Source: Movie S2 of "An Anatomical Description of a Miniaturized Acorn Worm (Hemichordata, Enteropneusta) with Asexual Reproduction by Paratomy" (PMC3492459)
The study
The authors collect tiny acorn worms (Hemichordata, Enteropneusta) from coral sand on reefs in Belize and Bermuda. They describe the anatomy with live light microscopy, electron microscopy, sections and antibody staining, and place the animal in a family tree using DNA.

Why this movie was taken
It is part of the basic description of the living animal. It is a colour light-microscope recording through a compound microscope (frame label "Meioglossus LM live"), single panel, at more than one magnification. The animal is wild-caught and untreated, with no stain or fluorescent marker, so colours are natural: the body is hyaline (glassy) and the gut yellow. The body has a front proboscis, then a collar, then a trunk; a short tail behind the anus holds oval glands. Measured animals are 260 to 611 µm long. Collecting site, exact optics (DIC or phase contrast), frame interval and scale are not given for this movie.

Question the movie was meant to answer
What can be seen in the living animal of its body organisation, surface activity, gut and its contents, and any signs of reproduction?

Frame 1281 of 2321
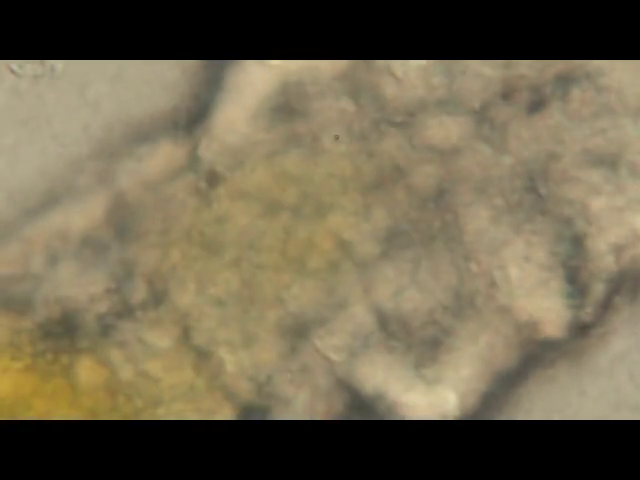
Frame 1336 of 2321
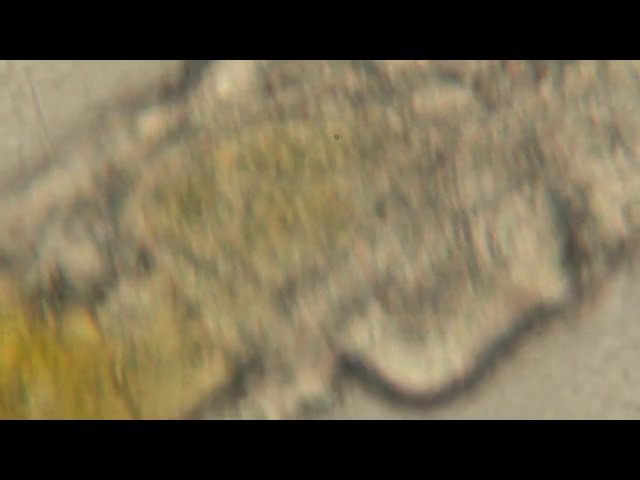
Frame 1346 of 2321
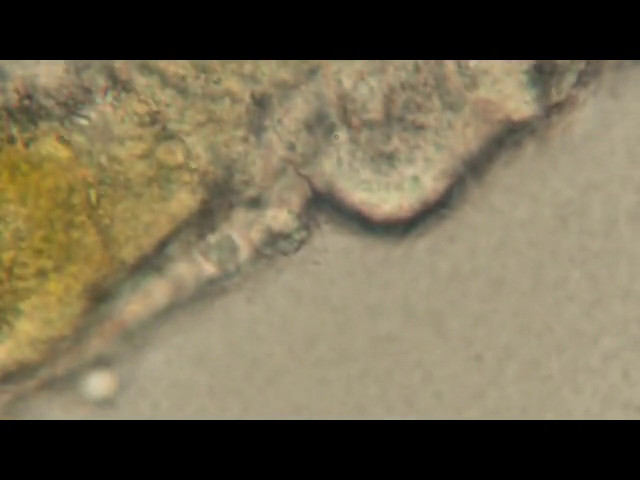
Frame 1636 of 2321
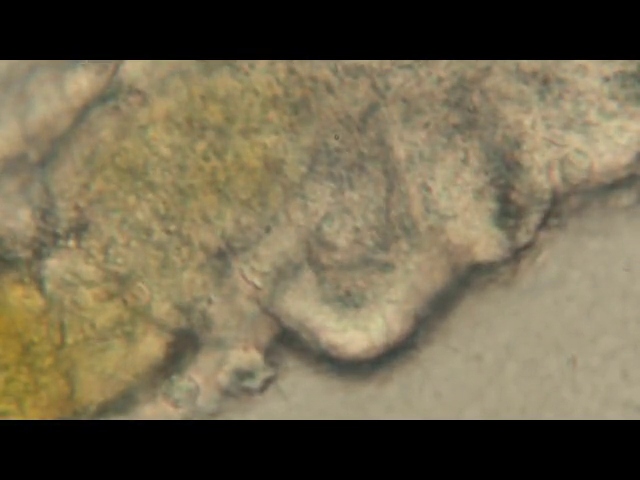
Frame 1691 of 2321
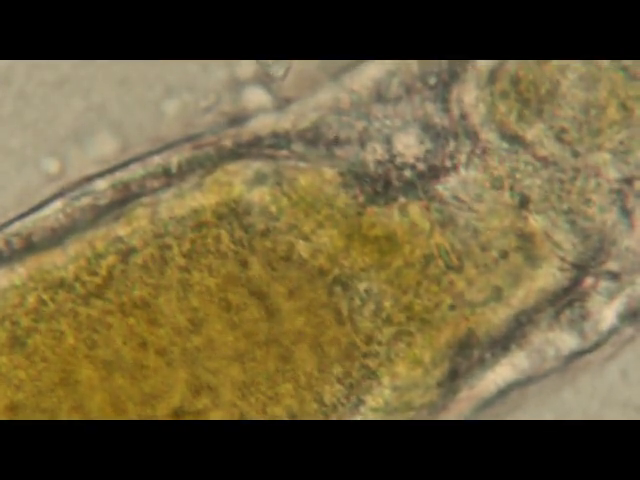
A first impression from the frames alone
The new pharynx carries gut pigment that the parent's pharynx lacks, as if made by remodelling old intestine. Frames show the parent's stretch between collar and gut as pale and granular without gut pigment (67-199). The matching region of the new individual holds a yellow, smooth-walled ovoid (591, 1326, 1658, 1691). Its wall curves round the hind corner, and only paler tissue links it to the rear gut. Inference: part of the parent's existing intestine may have been cut off and respecified into foregut, keeping its pigment, rather than a pharynx being built afresh from colourless cells. Trapped food, or a piece of intestine lying over a still colourless pharynx, would look similar. The notes treat the colour as a front-to-rear gradient and do not compare the two pharynges.

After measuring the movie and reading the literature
New worm's throat region contains gut-coloured yellow tissue
In one tiny acorn worm splitting in two, the throat region of the new rear animal holds yellow gut-like tissue that the front animal's throat lacks, probably because the parent's gut extends into it, but the movie cannot show old gut turning into a throat.

What cannot be tested comes first: this movie is a snapshot of one animal, with no lineage, markers or later stages, so it cannot show old intestine becoming pharynx.

A tiny acorn worm is dividing head to tail, and a new proboscis and collar have formed in mid-body. The first reader saw a yellow ovoid in the new collar and pharynx region, while the parent's pharynx is pale.

The colour difference is real. Taking blue minus green absorbance as yellowness, the ovoid exceeds pale new tissue in the same frame in 19 of 19 frames from four takes, by at least about 2.2 times. The parent's pharynx and oesophagus read 0.031-0.032, no yellower than its own proboscis, with red absorbance like the ovoid's. A worm in Movie S1, possibly the same one, looks similar at low resolution.

One detail needs correcting. The ovoid is joined to the rear gut by a yellow neck: the best path between them stays above pale tissue in 19 of 19 frames, and in the 12 frames showing the parent's gut it reads 0.063-0.074, against 0.024-0.031 towards the parent's gut. Two earlier readings went the other way, a midline dip to 0.025 and a box at 0.026-0.030; the overlay shows the box missed the off-centre neck. The neck is still paler than the ovoid at higher magnification, so there is a constriction, but not a separation.

The simplest reading is a forward stretch of intestine. The paper says the gut continues through the second zooid and feeds it until shortly before separation. Fig. 1C shows a yellow-brown mass under 'co', probably in this specimen, and Fig. 1D shows granular gut-like tissue filling an early new zooid. The ovoid's tint is nearer the parent's granular midgut than the golden rear contents, in one frame of an uncalibrated camera.

This supports an intestinal origin of the coloured tissue, not a change of fate. Trapped food, gut overlying a colourless pharynx, or normal young-pharynx pigment remain possible. In Fig. 1G the near-separation collar is mostly grey, which fits fading or displacement equally. The Ptychodera labelling study found gut cells mostly staying in the gut, which lends remodelling no support, though it concerns decapitation.

The passages and figures I read do not compare the two pharynges. Remodelling of old gut in paratomy is known in the annelid Pristina, where it makes a stomach. What is new here is only the colour contrast in one hemichordate. Sections and gut-region markers across fission stages would decide.

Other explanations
1. Food or fluid in a new colourless pharynx, about 15%. For: the rear midgut holds strongly yellow contents and diatom-like shells, and the yellow neck would let contents pass. Against: granular interior with no particles or clear lumen; tint nearer gut wall than rear contents (one frame). No test in the movie separates pigment in cells from pigment in a lumen.
2. Intestine lying above or below a separate, still colourless pharynx, about 10%. For: a curved pale cavity-like structure on one side of the collar, with flickering tissue nearby at 581-609 that may be cilia, could be the new mouth or buccal cavity. Against: the ovoid fills much of the collar width. A projection cannot exclude this.
3. Optical artefact, under 5%. Against: four takes, several magnifications and focus levels, with neutral neighbours in the same frame; also visible in Fig. 1C.
4. Normal pigment of a young pharynx built from new cells: cannot be excluded. No sexually produced juvenile is shown in the material I looked at.

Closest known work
Nearest, PMC10379933 (opened by keyword): during paratomy in the annelid Pristina, old gut behind the new head is remodelled into a new stomach by morphallaxis, with Xlox marking the region beforehand. Same: old gut changing identity in paratomy. Differs: annelid, stomach not pharynx, molecular evidence. Left as new here: only the colour contrast between old and new pharynx regions in one dividing hemichordate; the remodelling itself is not demonstrated.
PMC3492459 (source, opened): gut continuity through the second zooid; the mass is visible in Fig. 1C but not discussed in what I read.
PMC3353931 (opened by keyword): Enchytraeus regenerates head and tail and transforms old segments. Differs: fragmentation.
PMC10065570 (opened by keyword): in decapitated Ptychodera, labelled gut cells mostly stay in the gut and do not appear to feed the blastema; contributing cells come predominantly from ectodermal epithelium. This gives no support to gut-derived head tissue, though it does not test in-place gut remodelling.
PMC11039715 (opened by keyword): later Meioglossus species also divide by paratomy; returned passages do not describe new-pharynx origin.

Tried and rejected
Blue minus red absorbance was replaced by blue minus green, because dense pale tissue also raises it. The frame-401 ovoid box was dropped because the stage had begun to move. The low-magnification neck box (0.026-0.030) and the midline at frame 397 (0.025) spoke against a yellow neck; checked by overlay, they miss it, and a path-based measure replaced them. Frame-difference maps could not separate gut wall from lumen. 'Cut off from the rear gut' was rejected. Published figures were compared by eye only.

